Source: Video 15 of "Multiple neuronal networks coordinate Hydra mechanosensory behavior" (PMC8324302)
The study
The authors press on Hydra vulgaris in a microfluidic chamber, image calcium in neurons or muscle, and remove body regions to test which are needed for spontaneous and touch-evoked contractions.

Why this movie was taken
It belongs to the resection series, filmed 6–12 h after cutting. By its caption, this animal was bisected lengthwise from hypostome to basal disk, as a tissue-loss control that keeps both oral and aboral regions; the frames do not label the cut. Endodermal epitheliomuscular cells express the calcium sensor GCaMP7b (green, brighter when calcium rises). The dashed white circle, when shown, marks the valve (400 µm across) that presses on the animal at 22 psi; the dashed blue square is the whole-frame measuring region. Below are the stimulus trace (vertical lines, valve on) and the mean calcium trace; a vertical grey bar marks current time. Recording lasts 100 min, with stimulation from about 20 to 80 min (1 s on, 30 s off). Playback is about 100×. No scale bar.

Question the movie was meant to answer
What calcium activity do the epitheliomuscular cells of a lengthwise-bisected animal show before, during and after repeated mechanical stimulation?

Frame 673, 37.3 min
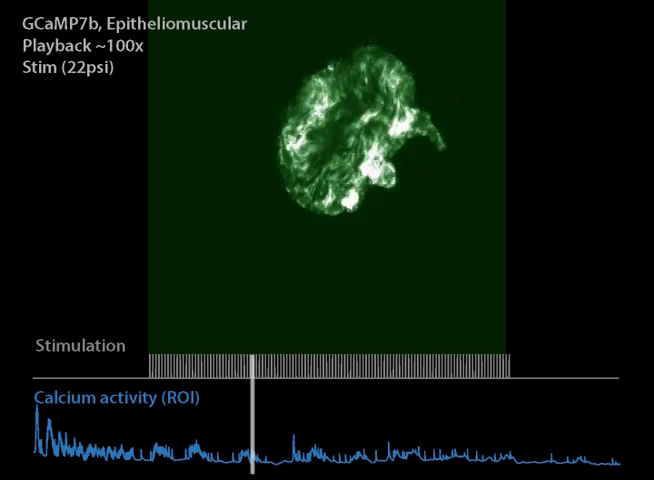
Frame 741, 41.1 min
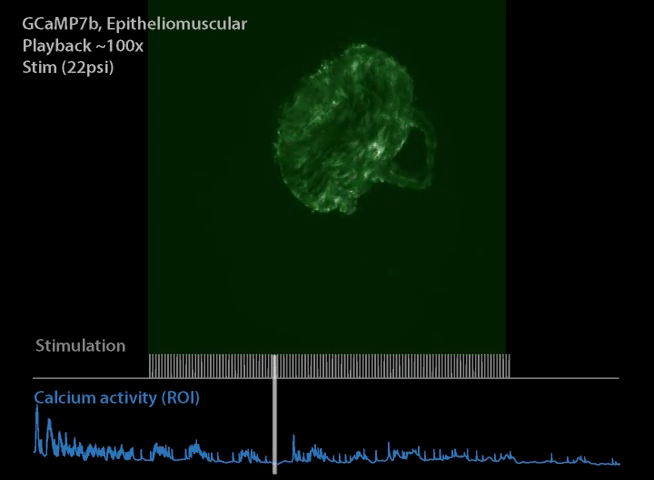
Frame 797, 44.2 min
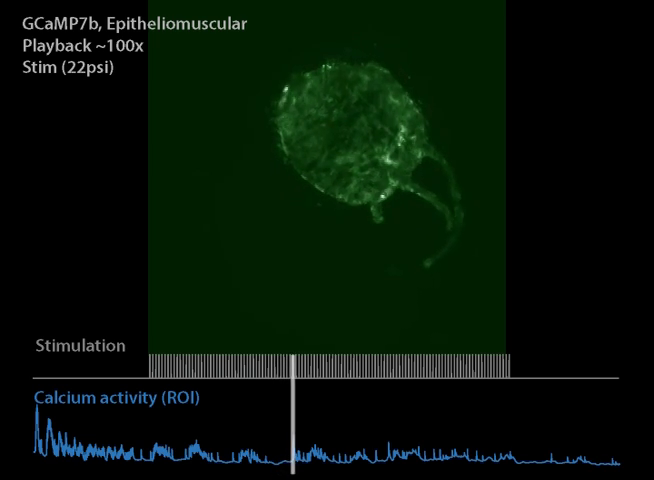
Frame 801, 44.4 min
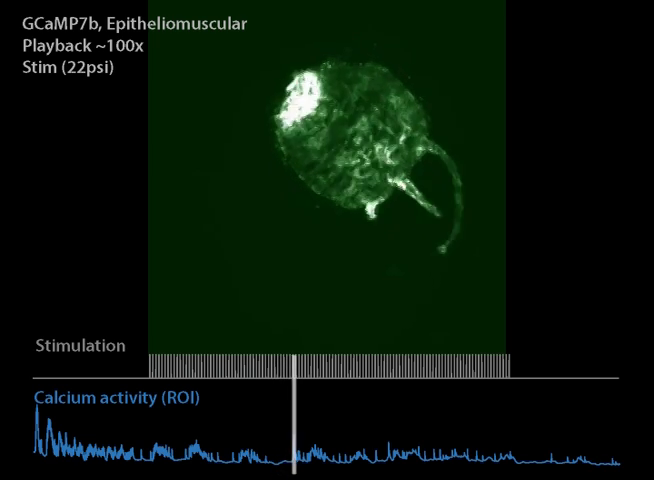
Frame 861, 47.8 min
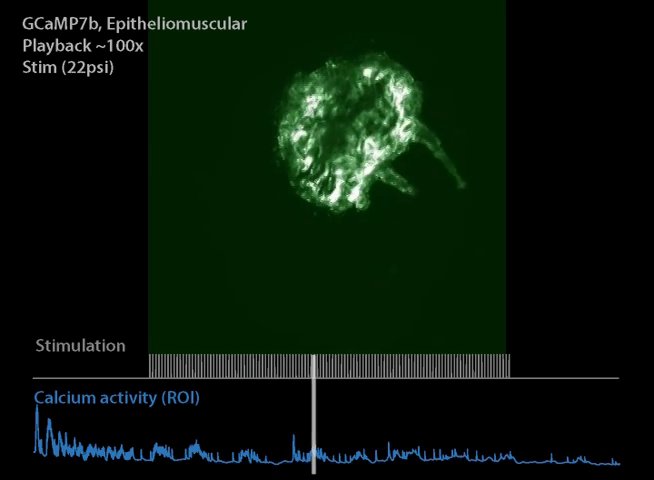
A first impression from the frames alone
A patch about one valve width across saturates within about 13 s, with a sharp border, and is gone within about 20 s. Seen: a few rim cells are bright at 44.2 min. By 44.4 min a compact patch saturates beside nearly quiet endoderm, after one of the quietest and most relaxed periods, and it has faded by 44.7 min. It makes the largest isolated pulse in the later trace. Inference: such a sharp edge in a coupled sheet suggests a coupling boundary, a distinct cell population such as the basal disk or peduncle, or a wound-edge compartment. A press came within about 10 s but the patch is not under the marked valve, so direct squeezing is unlikely. The preceding rest may have built up the amplitude.

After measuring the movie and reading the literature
Foot end of a half Hydra flashes alone
The bright patch is the foot end of a half-Hydra firing a calcium pulse, with the tentacles, while the middle of the body stays fairly dim; such foot-dominant pulses were commoner in the two cut-lengthwise animals filmed than in the two whole ones.

What could not be tested comes first. Only one frame in 13 s is available, so we cannot tell whether the rim cells seed the flash, or whether the body is skipped or merely fires at another moment. Neural drive and cell coupling were not measured.

The flash itself is real. At 44.4 min a patch of one valve area saturates opposite the tentacles and is mostly gone one kept frame later. Its mean goes 72, 228, 100, the rest of the body 62, 80, 69, and it does not overlap the marked valve. A third of it is clipped, which hardens the border. The tentacles light in the same frame. Weaker flashes at this end recur, so this is the foot end, not a one-off compartment.

Other films show similar foot patches in whole animals and in a second bisected one. A first comparison suggested that the foot leads in most whole-animal pulses. A stricter one does not: against mid-body, the foot was brighter at 23 of 42 and 18 of 43 onsets, no better than chance. In the bisected animals it was 22 of 29 and 12 of 12. Pulses strongly dominated by the foot made up 8 of 29 and 11 of 12 in the bisected animals, 4 of 42 and 0 of 43 in the whole ones, 0 of 47 in the footless and 0 of 8 in the headless. That is two animals against two, with a threshold chosen afterwards and a disc that covers more of a small body. It is a lead, not a result.

Is it press-evoked? Foot brightening clusters in the drawn stimulus cycle (p=0.0035; 0.012 without this flash), and the unstimulated films show none. Yet the cluster is half a cycle from the drawn line, a free period search failed and the whole stimulated animal shows no lock. It remains open. The idea that rest builds up the flash failed.

The source paper's resection figures hold only whole-frame measures. Its mean endodermal response peaks within 1 s and decays over about 4 s, so a brief flash between samples is ordinary. The nearest paper opened reports foot neurons firing at burst onset while body neurons are mostly silent. What is left as new is muscle calcium in half animals, where the foot pulse may often fail to bring in the body column. Wound compartment, squeezing and focus are unlikely; a coupling boundary at the foot is not excluded.

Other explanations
1. Wound-edge compartment (about 7%): aboral patches also appear in uncut animals by eye; but dominance in bisected animals leaves an effect of cutting open. No marker of the cut.
2. Static coupling boundary at the foot (10%): lit area varies between events and enlarges in video 4; no dye data, so not excluded.
3. Direct squeezing (about 3%): overlap 0 px, and patches occur unstimulated (videos 4, 14). But the paper reports tissue displacement up to 750 µm from the valve centre, and there is a weak stimulus lock.
4. Fold, motion or focus (under 3%): outline stable from 797 to 801 while brightness triples. Display clipping exaggerates the border.
5. Rest builds up amplitude (under 10%): no correlation.

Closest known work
Nearest: PMC8144215 (opened): at contraction-burst onset foot neurons fire, body neurons are mostly silent, and the foot contracts 2-4 times more strongly. Same: foot active while body is quiet. Left as new: endodermal muscle calcium, lengthwise-cut animals, and the higher share of foot-dominant pulses there.
PMC8324302 (source, opened): cites foot-to-hypostome calcium propagation; Szymanski and Yuste 2019 itself was not found and not opened.
PMC11452936 (passages opened): ec5 peduncle neurons belong to the CB circuit; neurons only.
PMC7452734 (passages opened): whole-body muscle imaging; no foot patch in the passages read.
PMC3882753 (abstract only): innexin-2 nerve cells of the lower body column coordinate contraction.

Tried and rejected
Frames between the kept ones are not available. The first press-phase estimate used a contaminated bar fit and was replaced in checks. An early fold gave a stronger value before stimulation than during it (0.36 against 0.27), and the free period search was not significant. The quiet-time idea failed. The comparison with the rest of the body (32/42 and 30/43 in whole animals) looked like foot-first, but against a mid-body disc it is 23/42 and 18/43; that claim was narrowed. In this movie the foot beat all far discs in only 2/29 onsets, median rank 0.75. The 2x threshold was chosen once, post hoc; a fixed disc covers more of a small animal, and clipping in bright whole animals could hide foot dominance. The blind patch search also found tentacle-base patches, which are commoner here than foot patches.

